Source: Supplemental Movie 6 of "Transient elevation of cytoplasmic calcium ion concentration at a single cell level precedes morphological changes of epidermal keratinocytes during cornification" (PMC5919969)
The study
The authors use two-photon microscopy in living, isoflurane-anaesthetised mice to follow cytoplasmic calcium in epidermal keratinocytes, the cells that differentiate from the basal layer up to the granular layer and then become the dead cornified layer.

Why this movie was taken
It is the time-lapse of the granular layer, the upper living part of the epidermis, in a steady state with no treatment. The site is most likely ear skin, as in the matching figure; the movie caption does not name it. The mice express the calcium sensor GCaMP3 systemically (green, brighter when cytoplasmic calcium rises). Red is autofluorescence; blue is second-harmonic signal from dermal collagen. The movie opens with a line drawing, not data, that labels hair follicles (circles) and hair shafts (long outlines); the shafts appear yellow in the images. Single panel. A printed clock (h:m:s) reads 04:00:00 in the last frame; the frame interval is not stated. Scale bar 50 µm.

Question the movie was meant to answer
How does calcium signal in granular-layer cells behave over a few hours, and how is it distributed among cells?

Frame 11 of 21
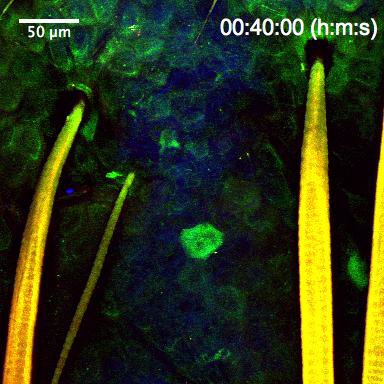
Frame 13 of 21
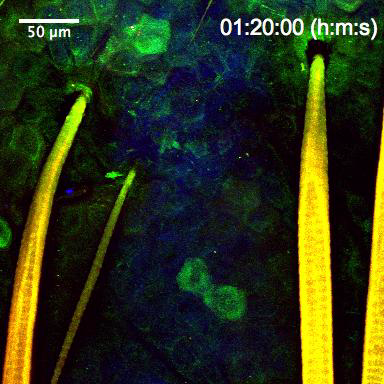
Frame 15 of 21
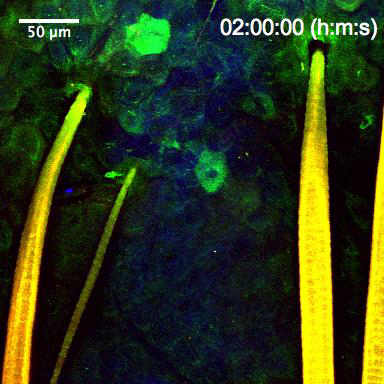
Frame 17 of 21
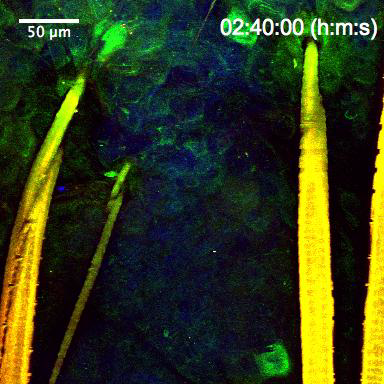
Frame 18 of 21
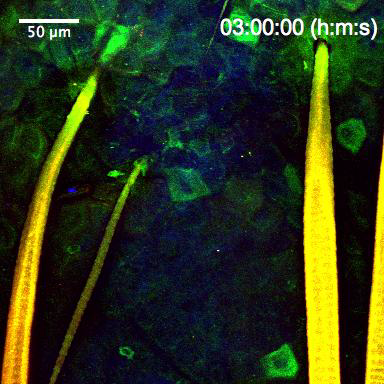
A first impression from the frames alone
Small, brief GCaMP3-positive rings that are not granular keratinocytes. Seen: hollow bright-rimmed profiles about 10 µm across flash up at scattered sites (clearest at 100, 120, 180, 200 and 240 min, weaker at 40 and 140 min). Clear ones are missing from the same place 20 min later. The 100 min one looks two-lobed, like two small compartments side by side. Possible recurrences within about 20 µm: lower centre at 40, 100 and 140 min, and the central site at 100 and 240 min. Established: Langerhans cells and epidermal T cells live in mouse epidermis, Langerhans dendrites can reach through the granular tight junctions, and sensory endings also reach this level; a systemic sensor could report any of them. Inference: these may be brief calcium rises or visits by a non-keratinocyte cell surveying the barrier, or the small first apical face of a keratinocyte entering the top tier. The background does not mention them.

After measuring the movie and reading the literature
Tiny green rings resemble known basal-cell calcium spikes
Small rings that flash up for one frame in a movie of the upper living skin are real, and they most likely are the seconds-long calcium spikes of ordinary bottom-layer skin cells that the same paper describes, although their depth and cell type could not be tested here.

Depth, cell type and duration of the rings could not be tested on this file, so their identity is inferred.

The rings are seen. Eleven small green candidates appear in 13 frames at scattered sites; the 10 that can be followed are gone 20 min later. Five are clearly hollow (100, 120, 180, 200 and 240 min), though only 4 of 11 pass the strictest hollowness null and one falls just below it. The clear ones are 9-11 µm wide; three granular cells measured 30-35 µm. Recurrence at fixed sites is no more than chance.

The best explanation lies elsewhere in the same paper. Each frame shows hair shafts and dermal collagen together, so it probably spans the depth of the thin ear epidermis; Methods do not say. Fig. 1a looks like this field at time 0, mirrored, and the authors arrow a basal calcium-high cell in it. In Fig. 1d, active basal cells appear as small hollow rings, single or grouped, as expected if the sensor is kept out of basal nuclei.

Compared at the same scale, outer diameter lies in Movie 1's 10-90% range for 5 of 5 clear rings and 9 of 11 candidates. Only 2 of 616 Movie 1 tracks last over 60 s. Hollow neighbours resembling the 100 min profile are seen in Movies 1 and 2.

Some measurements do not fit. Candidates number 0.85 per frame (clear rings 0.38), below the 1.4-4.7 that Movie 1 predicts. Eight of 11, including all five clear rings, are brighter than 90% of Movie 1 events. The clear rings are also hollower and wider-ridged than the Movie 1 median, and colour falls in Movie 1's range in 4 of 6. Different gain, site, depth sampling and my eye favouring bright rings may explain this; none was tested.

I put basal keratinocyte spikes at about 85% for the five clear rings. A Langerhans or T cell flash is about 7%; nerve, debris, focus slip or an emerging apical face fit worse. The smallest or truncated objects (140 min, and one at 160 min) remain uncertain. The first reader was probably right that these are not granular cells, but a barrier-surveying cell is not supported.

The nearest outside paper that I opened finds the same single and clustered basal spikes with a keratinocyte-only sensor, and none in the layer directly above. What remains new is only that such rings may be visible, unremarked, in Movie 6.

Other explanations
Langerhans cell or epidermal T cell with a brief calcium rise: about 7%. For: systemic sensor; these cells live in the epidermis (established); the rings are brighter and fewer than typical Movie 1 basal spikes. Against: no dendrites visible, size within the basal-spike range in 9 of 11, and two-lobed forms like basal neighbours. No marker: not tested.
Surface debris or autofluorescence: about 3% for the clear rings. Against: red/green 0.11-0.17 in 6 of 6 measured, far from hair; single-frame presence. f16 and f17 (166,333) are too small or truncated to exclude it; f17 is motion-affected.
Emerging apical face of a keratinocyte: about 2%. Against: granular elevations last about 40 min in the paper; 10 of 10 testable candidates are gone by 20 min, and no large bright cell was noticed following at the site. Depth not tested.
Focus shift or tangential slice of a granular cell: about 2%. Against: texture correlation 0.69-0.94 and shifts mostly under 1 px; the f18 rings follow a 3.7 px shift, so are less protected.
Sensory ending: about 1%. A hollow profile about 10 µm wide looks like a cell body (inference). No nerve marker: not tested.

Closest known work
PMC5919969 (the source; opened, read whole): same mouse line and ear skin, small hollow basal rings lasting seconds. Left as new: only that similar rings can be seen in Movie 6, unremarked.
PMC10140546 (opened, keyword passages; Moore et al. 2023): live mouse epidermis with a keratinocyte-restricted GCaMP6s; 65.9% of basal events single-cell, 31.3% in clusters of two or more; no signalling in the spinous layer directly above; cites Murata 2018. Same phenomenon; differs in sensor and seconds-scale imaging of one layer.
PMC12154774 (not opened; abstract only): intravital Langerhans imaging; no calcium rings in the part shown.

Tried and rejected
Core/rim ratio: failed its positive control, calling visibly hollow rings solid (e.g. f14 at 1.77). Automatic hollowness: only 10% of Movie 1 events passed their null, so it cannot show that the movies match. Automatic blob search: 9 of 11 recovered, many false hits near hairs. Recurrence at fixed sites: tested, not found (p = 0.63). Rate match with Movie 1: tested, observed rate lower than every prediction. Brightness match: 8 of 11 above Movie 1's 90th percentile. Searches for Langerhans or T-cell calcium imaging in epidermis: nothing directly relevant among titles returned; two searches only.

